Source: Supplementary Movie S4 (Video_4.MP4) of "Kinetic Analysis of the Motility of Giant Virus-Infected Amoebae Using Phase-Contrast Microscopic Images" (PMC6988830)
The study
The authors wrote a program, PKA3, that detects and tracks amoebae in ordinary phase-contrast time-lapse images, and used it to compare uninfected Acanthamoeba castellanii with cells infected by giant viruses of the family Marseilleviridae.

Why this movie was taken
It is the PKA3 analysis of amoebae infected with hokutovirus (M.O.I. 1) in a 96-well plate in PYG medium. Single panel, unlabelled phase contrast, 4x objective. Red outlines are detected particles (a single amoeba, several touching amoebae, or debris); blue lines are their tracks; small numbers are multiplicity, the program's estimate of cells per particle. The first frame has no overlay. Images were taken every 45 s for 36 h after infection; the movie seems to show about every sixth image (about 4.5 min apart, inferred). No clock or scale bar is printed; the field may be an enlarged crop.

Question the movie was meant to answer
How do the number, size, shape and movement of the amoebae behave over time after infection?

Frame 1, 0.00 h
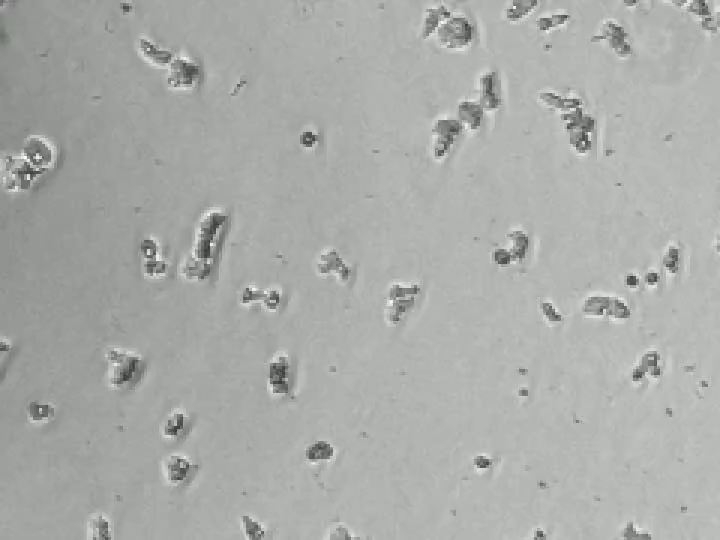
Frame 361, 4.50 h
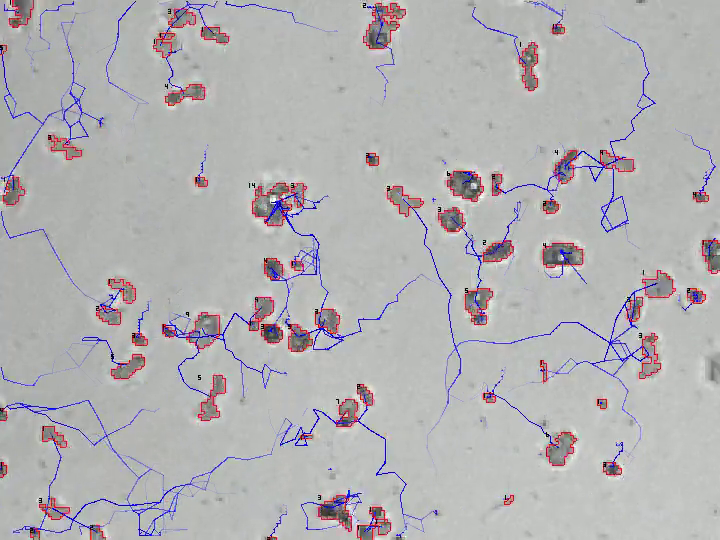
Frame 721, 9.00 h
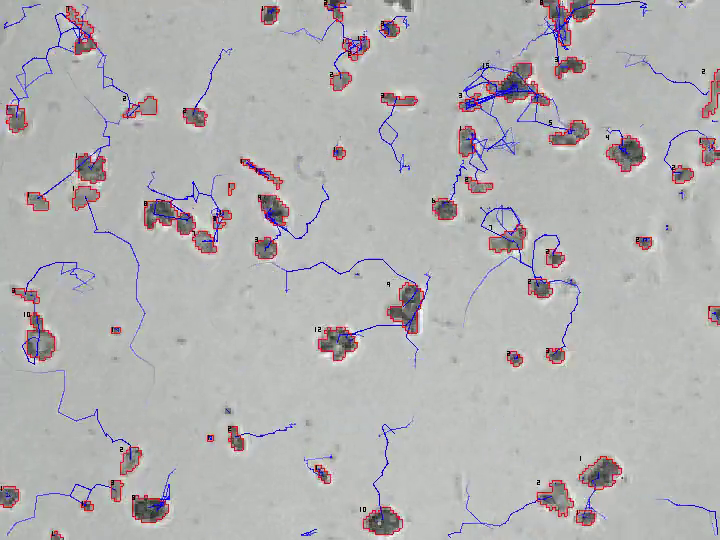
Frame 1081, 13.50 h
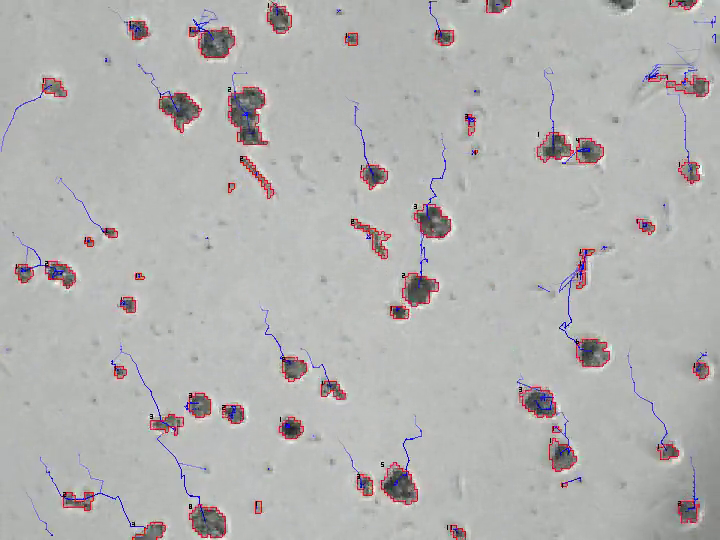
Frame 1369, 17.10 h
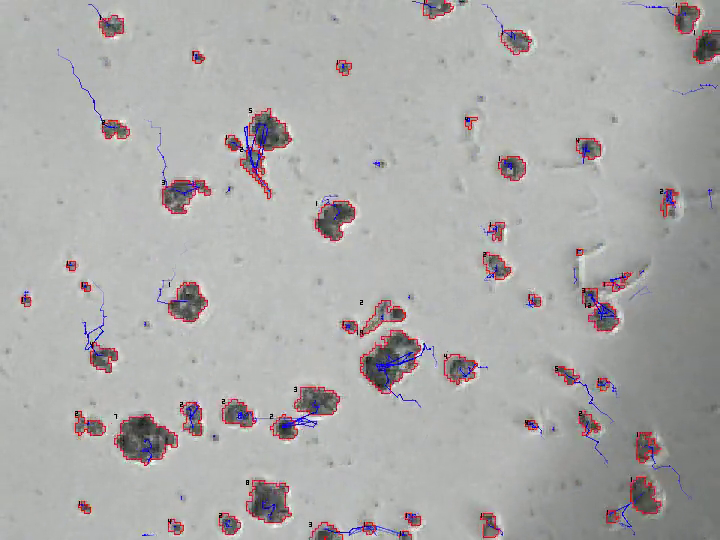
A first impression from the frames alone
Nearly all independent crawling is gone by about 10 to 11 h, with no obvious uninfected third left at M.O.I. 1. Seen: winding or looping tracks are still common at 9.0 to 9.25 h. At 10.27 and 11.31 h most bodies are compact, with dot-like or straight parallel tracks, and few spread cells remain. Known: random uptake at M.O.I. 1 leaves about 37% of cells uninfected in the first round. Inference: that fraction should still crawl unless the effective M.O.I. was higher, secondary infection was already complete, or uninfected cells round up through a bystander signal or capture by sticky infected cells. The apparent synchrony is not explained by the background.

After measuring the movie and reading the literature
Infected amoebae slow together, but not completely
In one well given about one virus dose per amoeba, crawling falls steeply between 6 and 10 hours, but many bodies still move at 11 hours, so the claimed absence of an uninfected third is not shown.

The fate of individual cells cannot be tested here: no infection marker, one hokutovirus well, no second dose. What can be measured is movement.

Acanthamoebae given hokutovirus do lose most of their winding crawl, and the first reader placed the steep part correctly. In the published crop, track length per particle falls from 200-230 pixels at 2-5 h to about 80 at 10-11 h, while uninfected amoebae are at 315-325 at those hours. The raw movie of the same well agrees: the fraction of bodies that stay put for 225 s climbs from 0.12 to 0.44 by 10 h, against about 0.06 in uninfected cells. It is not a drawing artefact.

'Nearly all' fails for the full field. The same test reads 0.81 at 24 h, so 0.44 means about 46% have stopped. Of trackable single bodies, 28-30% still move across or against the local stream at 10-11 h, versus 45-51% early, and curved tracks persist at 11.0 and 11.5 h. These figures are imperfect: early fast cells are undersampled, merging or uneven gliding can mimic crawling, the off-axis share is flat from 9 to 13 h, and in the published crop about two thirds have stopped. Still, the reader's own refuting condition, about a third still moving elsewhere, is nearly met.

Nor is slowing synchronous. At 7 h, 3 of 16 regions have slowed and 6 have not; by 9 h all 16 have. The crop lies mostly in early regions. From 11 h a common downward displacement, the bias the paper reports, makes straight tracks a poor sign of lost motility.

A missing uninfected third is thus not shown, and no bystander signal is needed. Ordinary infection, uneven dose and capture by clumps could suffice; none was tested. Kyotovirus at the same nominal dose dips at 7 h, rebounds at 9 h and still winds at 11.5 h. The dose is uncertain: 20,000 cells per microlitre cannot match 418 particles seen and is probably per millilitre (scale read by eye).

The paper plots average-step loss, not the moving fraction; its Fig. 5 step curves look exchanged relative to Fig. 3B. Images of Figs S1-S2 were not seen. The low-dose puzzle is in print for kyotovirus, with vesicles or medium compounds suggested. Total stagnation by 12-13 h at M.O.I. 1 is reported for two mimiviruses, and capture by hokutovirus bunches is proposed. What is left is a correction: slowing here is graded and regional.

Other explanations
The percentages are for 'contributes' and can overlap; all are inference, none tested.
1. Effective dose above nominal, about 0.35. For: M.O.I. comes from a TCID50 endpoint and cell count, and virus-filled vesicles exist. Against: clumping at a fixed titre would leave more cells uninfected. Dose note: the paper says 20,000 cells/uL in 100 uL, i.e. 2 million per well, but frame 1 holds 418 particles in the full field. With scale read by eye from Fig. 2 and a standard well area (established knowledge) that is about 2,500 per well, matching 20,000 cells/mL as used in the 2021 follow-up. Probably a unit typo; if virus was truly dosed for 2 million cells the M.O.I. would be far higher.
2. Capture of healthy cells by sticky infected ones, about 0.3. For: hokutovirus bunches form by 8 h and are reported to contain healthy cells; tupanvirus bunches bind uninfected amoebae; single-size particles fall from 428 at 7 h to 296 at 13 h. Against: many still bodies are single; uninfected cells cannot be told apart here.
3. Secondary infection complete by 10 h, about 0.1. Against: marseillevirus lysis is described at 12 h.
4. Secreted bystander signal, about 0.05. Nothing here tests it.
5. Artefact of display or imaging for the decline itself, about 0.05. Against: visible in the overlay-free movie and absent in the control. Reading straight parallel tracks as simply 'no crawling' is a separate problem, since a common downward displacement dominates from 11 h.

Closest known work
Nearest: PMC8552732 (opened): same laboratory, kyotovirus at M.O.I. 1, 10, 100. It says it is unlikely all cells were infected at once at low M.O.I., that change by 18 h at M.O.I. 1 is faster than expected, and suggests vesicles, a fast cycle, or analysis of compounds in the medium, citing the faustovirus encystment factor. Same argument, sister virus; hokutovirus was excluded. Left as new here: only a rough stopped fraction and its regional timing in one hokutovirus well.
PMC6988830 (opened): source; average step loss and bias, no moving fraction.
PMC11285858 (opened): A. castellanii motility at M.O.I. 1; total stagnation about 12 h (M4), 13 h (tupanvirus), 24 h (APMV). Different viruses.
PMC7966940 (opened): hokutovirus M.O.I. 1; bunches at 8 h, almost all cells with CPE at 48 h; bunches proposed to capture healthy cells.
PMC6543897 (passages opened): hokutovirus isolation, TCID50-based M.O.I., bunches with normal cells.
PMC6336878 (passages opened): tupanvirus bunches bind uninfected amoebae.
PMC8208085 (passages opened): vesicles and 12 h cycle.
PMC9769910 (abstract in search only): Marseillevirus depolymerises host actin.

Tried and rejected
30 min tracks in the raw movie: only 12-38 of about 420-520 particles trackable over 0-5.5 h, too selective. Replaced by 15 min tracks, still selective, and by a link-free stay test with chance offset, which reads near zero in uninfected and 0.8 in late still cells. Whole-frame drift as the cause of parallel tracks: rejected, since still bodies remain in place beside gliding ones and most 15-40 px bodies stay put. I did not establish whether the gliding is passive or active. Crop taken as the well: rejected, timing differs by tile. First segmentation run gave no output, rewritten. Not run: frame-by-frame count of spread cells by eye; 45 s tracking (only every fifth frame decoded).

